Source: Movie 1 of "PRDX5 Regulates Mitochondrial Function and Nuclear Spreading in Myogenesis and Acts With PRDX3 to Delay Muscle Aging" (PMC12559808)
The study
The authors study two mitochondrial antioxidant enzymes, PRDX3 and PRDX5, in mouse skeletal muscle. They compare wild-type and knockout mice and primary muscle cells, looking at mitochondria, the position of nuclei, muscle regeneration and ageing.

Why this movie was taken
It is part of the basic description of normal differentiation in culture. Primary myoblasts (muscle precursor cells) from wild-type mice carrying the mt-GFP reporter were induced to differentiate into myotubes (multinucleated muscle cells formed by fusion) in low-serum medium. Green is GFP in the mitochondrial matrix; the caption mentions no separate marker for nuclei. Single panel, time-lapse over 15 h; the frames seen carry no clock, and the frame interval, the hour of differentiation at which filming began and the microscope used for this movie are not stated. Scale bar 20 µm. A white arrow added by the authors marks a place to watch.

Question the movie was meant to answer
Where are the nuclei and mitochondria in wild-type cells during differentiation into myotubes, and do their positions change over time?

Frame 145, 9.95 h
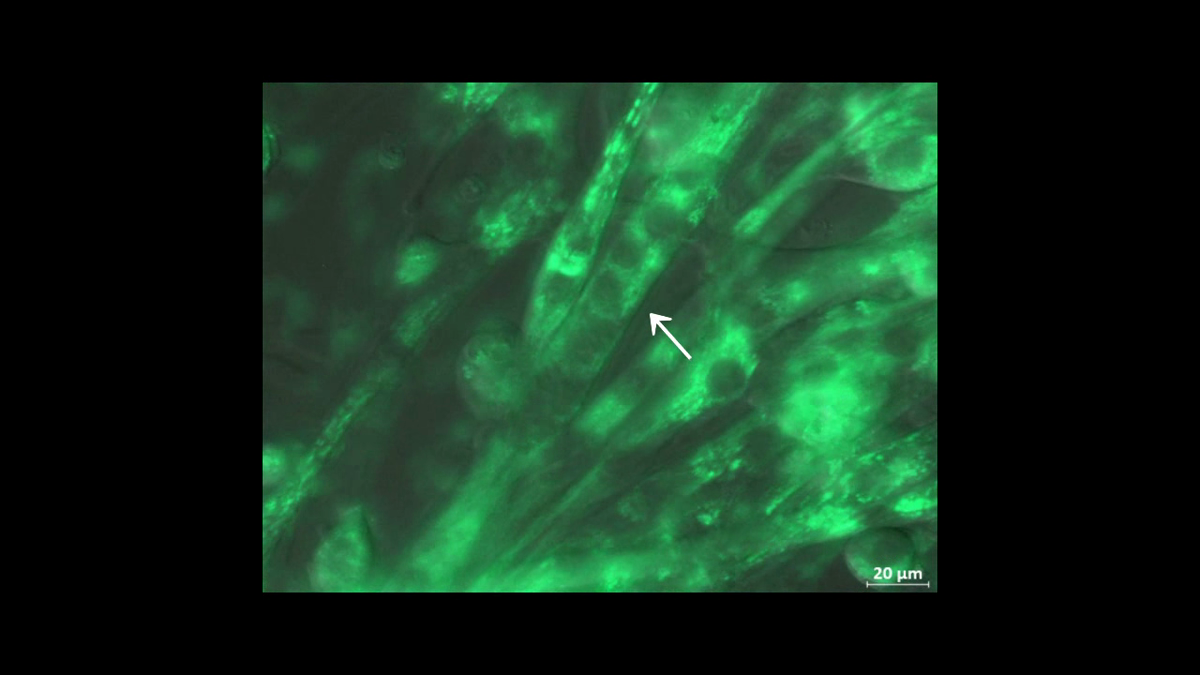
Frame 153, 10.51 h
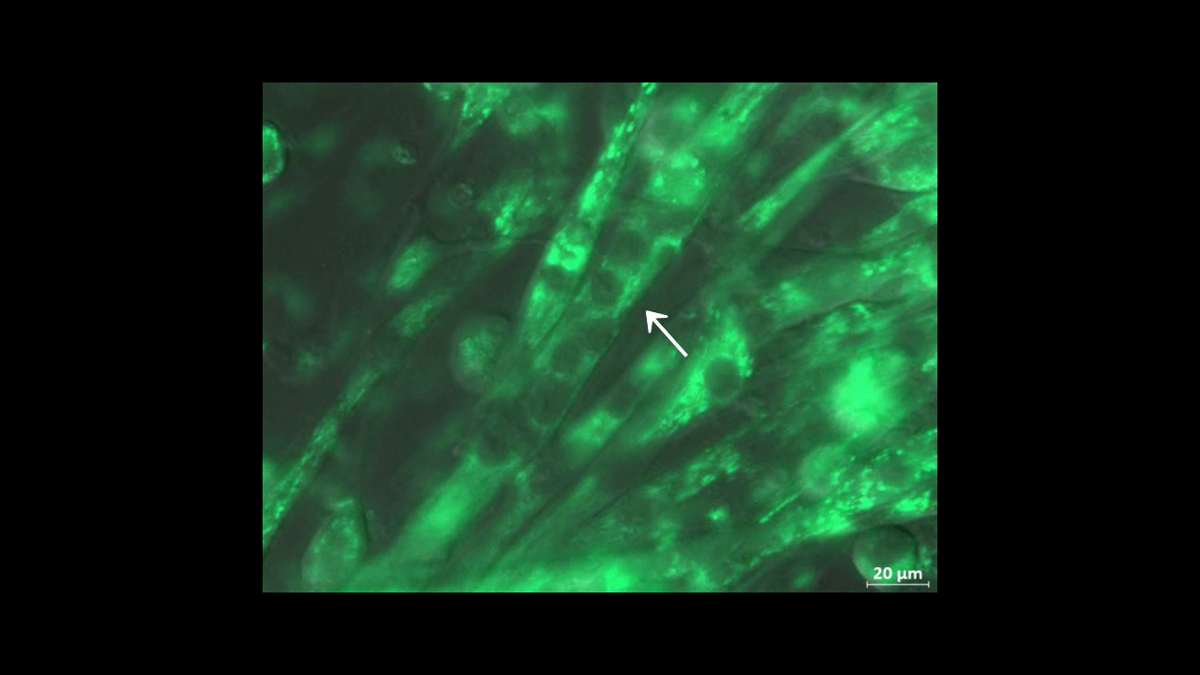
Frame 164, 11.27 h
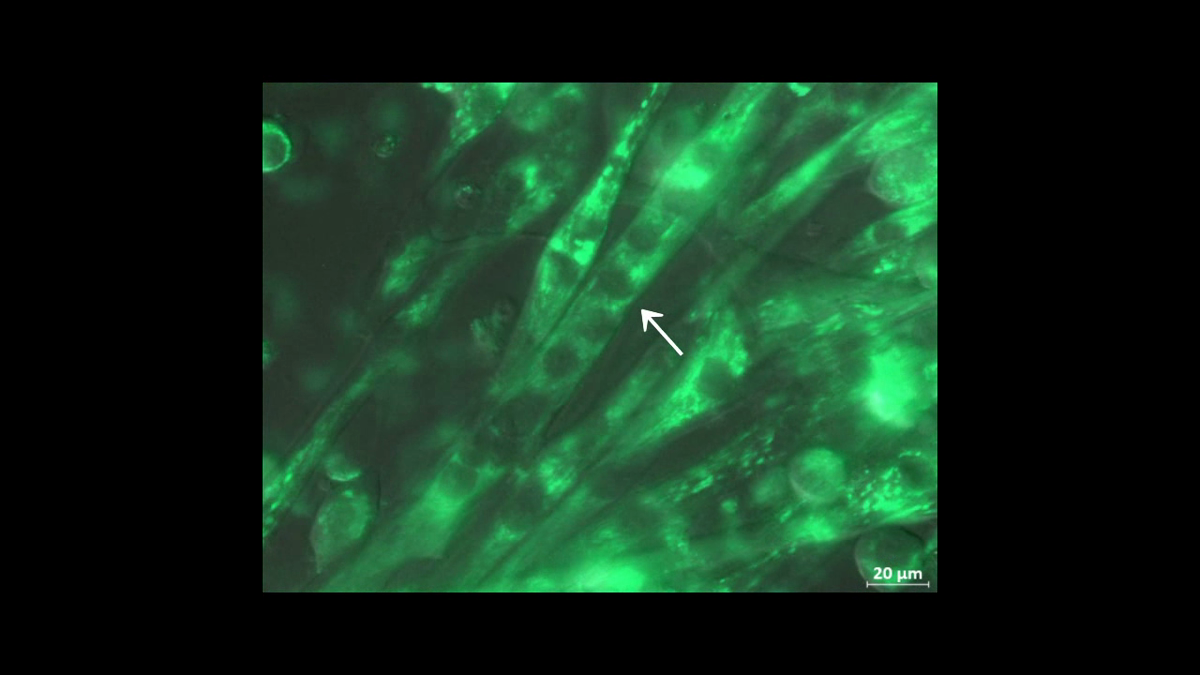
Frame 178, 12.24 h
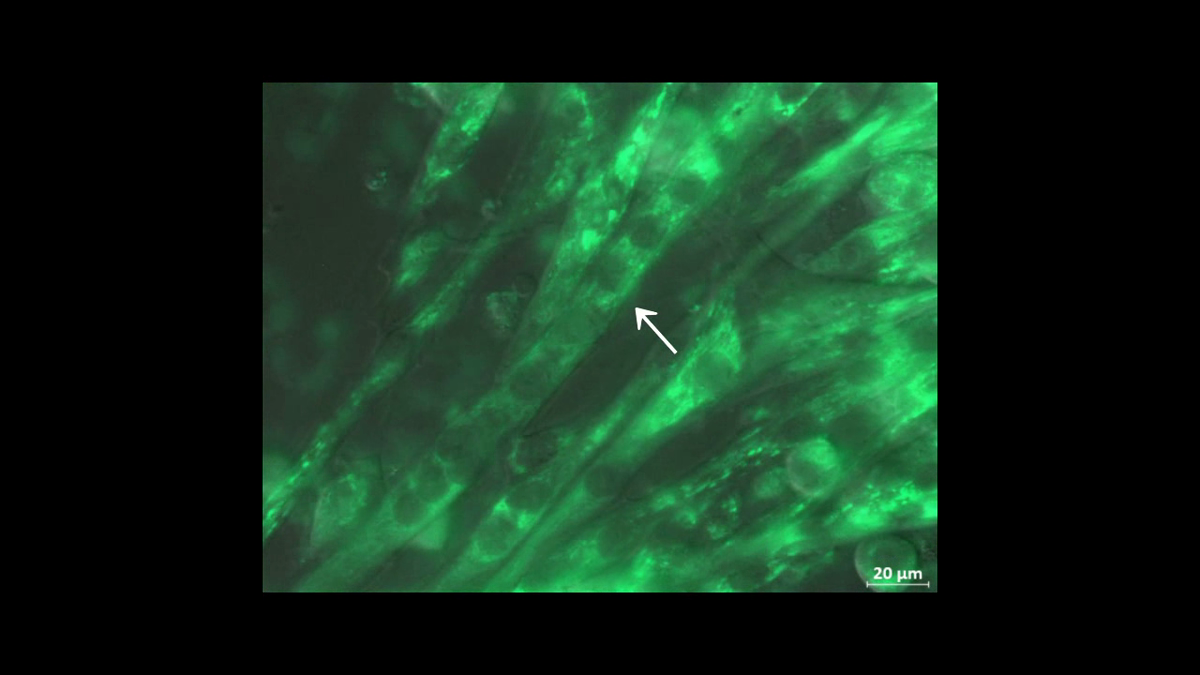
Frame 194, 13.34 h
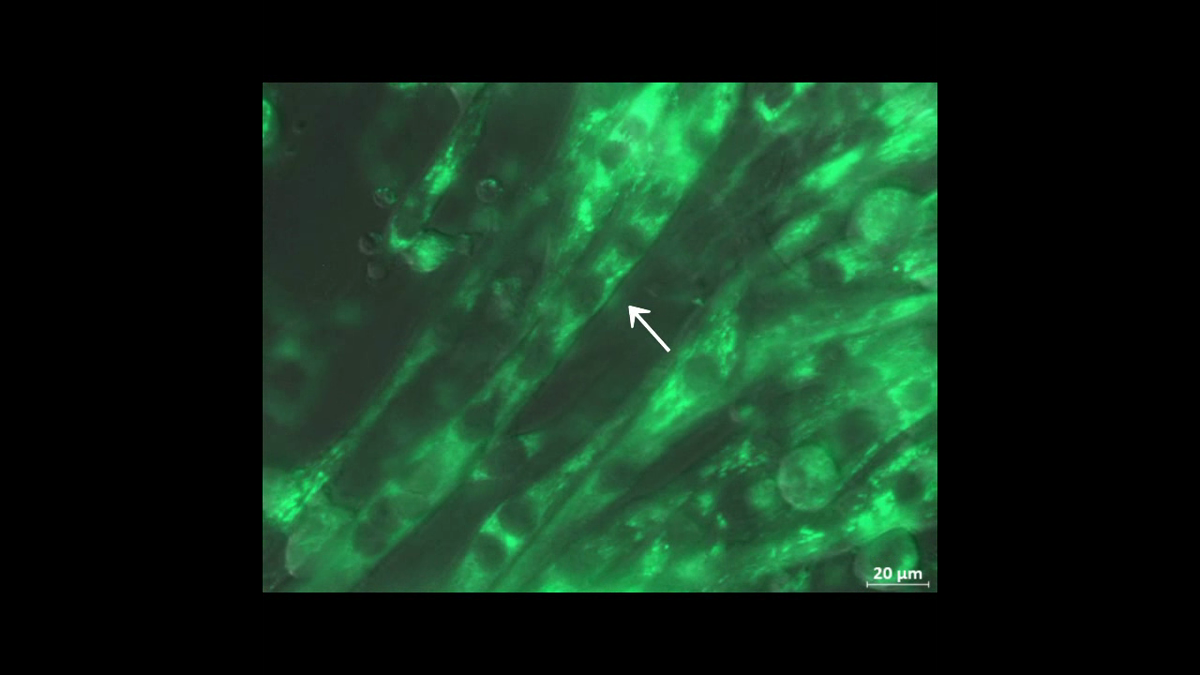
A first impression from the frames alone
Presumed nuclei spread toward both ends of one myotube around a nearly fixed middle. Frames: my notes match five mitochondria-bordered gaps that span about 54, 63 and then 80 µm. Upper gaps move up and lower gaps move down, while the two gaps by the arrow stay within about 3 µm. Known: myotube nuclei gather after fusion and later spread by microtubule and motor forces. Inference: nuclei may push apart or be pulled outward from a local centre, rather than being carried by one-way flow. Stretching of the myotube gives the same pattern, and matching of the lowest gap through blur is uncertain.

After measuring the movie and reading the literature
Nuclei spreading along a newly formed muscle cell
In one growing muscle cell in culture, a row of nuclei opens out for over an hour and then slides mostly one way, which is the normal nuclear spreading that the authors' arrow marks.

After myoblasts fuse, a young myotube gathers its nuclei and later spaces them along its length. The question was whether frames 153-178 show nuclei opening toward both ends around a fixed middle, and whether that says more than normal spreading.

What could not be tested comes first. Nuclei are unlabelled here, the tube has no surface marks, and nothing perturbs microtubules or motors, so cause is untested. All numbers concern one myotube and about five real images, because the movie is interpolated.

Part of the pattern holds. Dark, mitochondria-bordered discs form a file beside the arrow. N5 moves 9.9±1.6 µm toward the lower end while N2 moves 4.8±0.8 µm up, and the N1-N5 span grows from 63 to 77 µm between frames 159 and 177. The fixed middle is weaker. N4 is unresolved (-1.1±4.1 µm) and N3 moves like N2 (+3.9±1.9). Nuclei in other cells wander by up to about 3 µm over the same frames and their separation varies by nearly 8 µm over frames 147-195, so the upward half is small.

Looking past the window changes the reading. From 177 to 195 all four measured nuclei go toward the lower end, by 6 to 23 µm. Gaps widen unequally by 195 (N2-N3 26%, N4-N5 108%), which argues against uniform stretching; uneven stretching remains possible.

Other movies show that spreading is general in the few tubes available: 3 of 3 wild-type tubes spread and each has a spell of opposite movement. Only 1 of 3, in Movie 3, has a clearly still Hoechst-stained nucleus (within 1.4 µm) between neighbours leaving about 24 µm left and 12 µm right. In Movie 2 the upper nucleus rises briefly while the next descends, then the file travels down (by eye). Prdx5 knockout cells keep a cluster in 2 of 2, though a few nuclei lie outside it in Movie 2.

The source paper reports the event. Its Movie 1 legend says the arrow marks centration followed by spreading, its text describes spreading along the long axis, and Figure 5F draws it to both ends. Splitting toward opposite poles and microtubule repulsion are in print for Drosophila, and microtubules from the nuclear envelope for mammalian myotubes.

I judge the observation partly confirmed and the local-centre reading partly supported. It is normal spreading. The order, brief opening then one-way travel (2 of 3 tubes), is at most a lead.

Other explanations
1) Uniform stretching of the tube: about 10% as sole cause. Over 153-195 N2-N3 grew 26% (15.6 -> 19.7 µm) while N4-N5 grew 108% (13.4 -> 27.9) and N3-N4 72%. Within 153-177 alone the split between N3-N4 and N4-N5 rests on the unreliable N4. Non-uniform stretch is not excluded.
2) One-way flow or travel of the file: contributes; it describes 177-195 well, but not the opposite signs of N2 and N5 in 153-177.
3) Stage drift: excluded as sole cause; other nuclei moved no more than about 3 µm along the axis over 153-177.
4) Wrong matching through blur: unlikely for N2, N3, N5; possible for N4 at 177 (contrast 0.06), for N1 (faint until 171) and N6.
5) Interpolated frames: real; they inflate the number of time points but do not create the displacement.

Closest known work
Nearest: PMC12559808 (source, opened in part), same movie and same event, called spreading, with Figure 5F drawing it to both ends; left over is only the order and size of single-nucleus displacements. PMC6013246 (opened, passages): states that the Drosophila embryonic muscle cluster splits in two, goes to opposite poles, then spreads; models microtubule repulsion; differs in organism and in fitting fixed larval muscles. PMC5640514 (opened, passages): spreading in C2C12 and human myotubes depends on Nesprin-1 and Akap450, with simulation including Kif5b; spreading factor rather than tracks in the passages read. PMC4270490 (opened, passages): kinesin/dynein adaptor Syd in Drosophila myonuclear positioning, with kymographs of translocating nuclei; no fixed-centre opening in the passages read.

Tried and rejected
Automatic dark-blob tracking jumped to tube edges; discarded, except that its N5 path was continuous. Tube width from cross-profiles: neighbouring tubes confuse the edges, so thinning, a test of stretch, is undecided. The spot beside the Movie 3 tube moves under 1 µm but may be debris, so it rules out only stage drift, not stretch. My first reading that the middle pair stayed fixed did not survive the placement test.

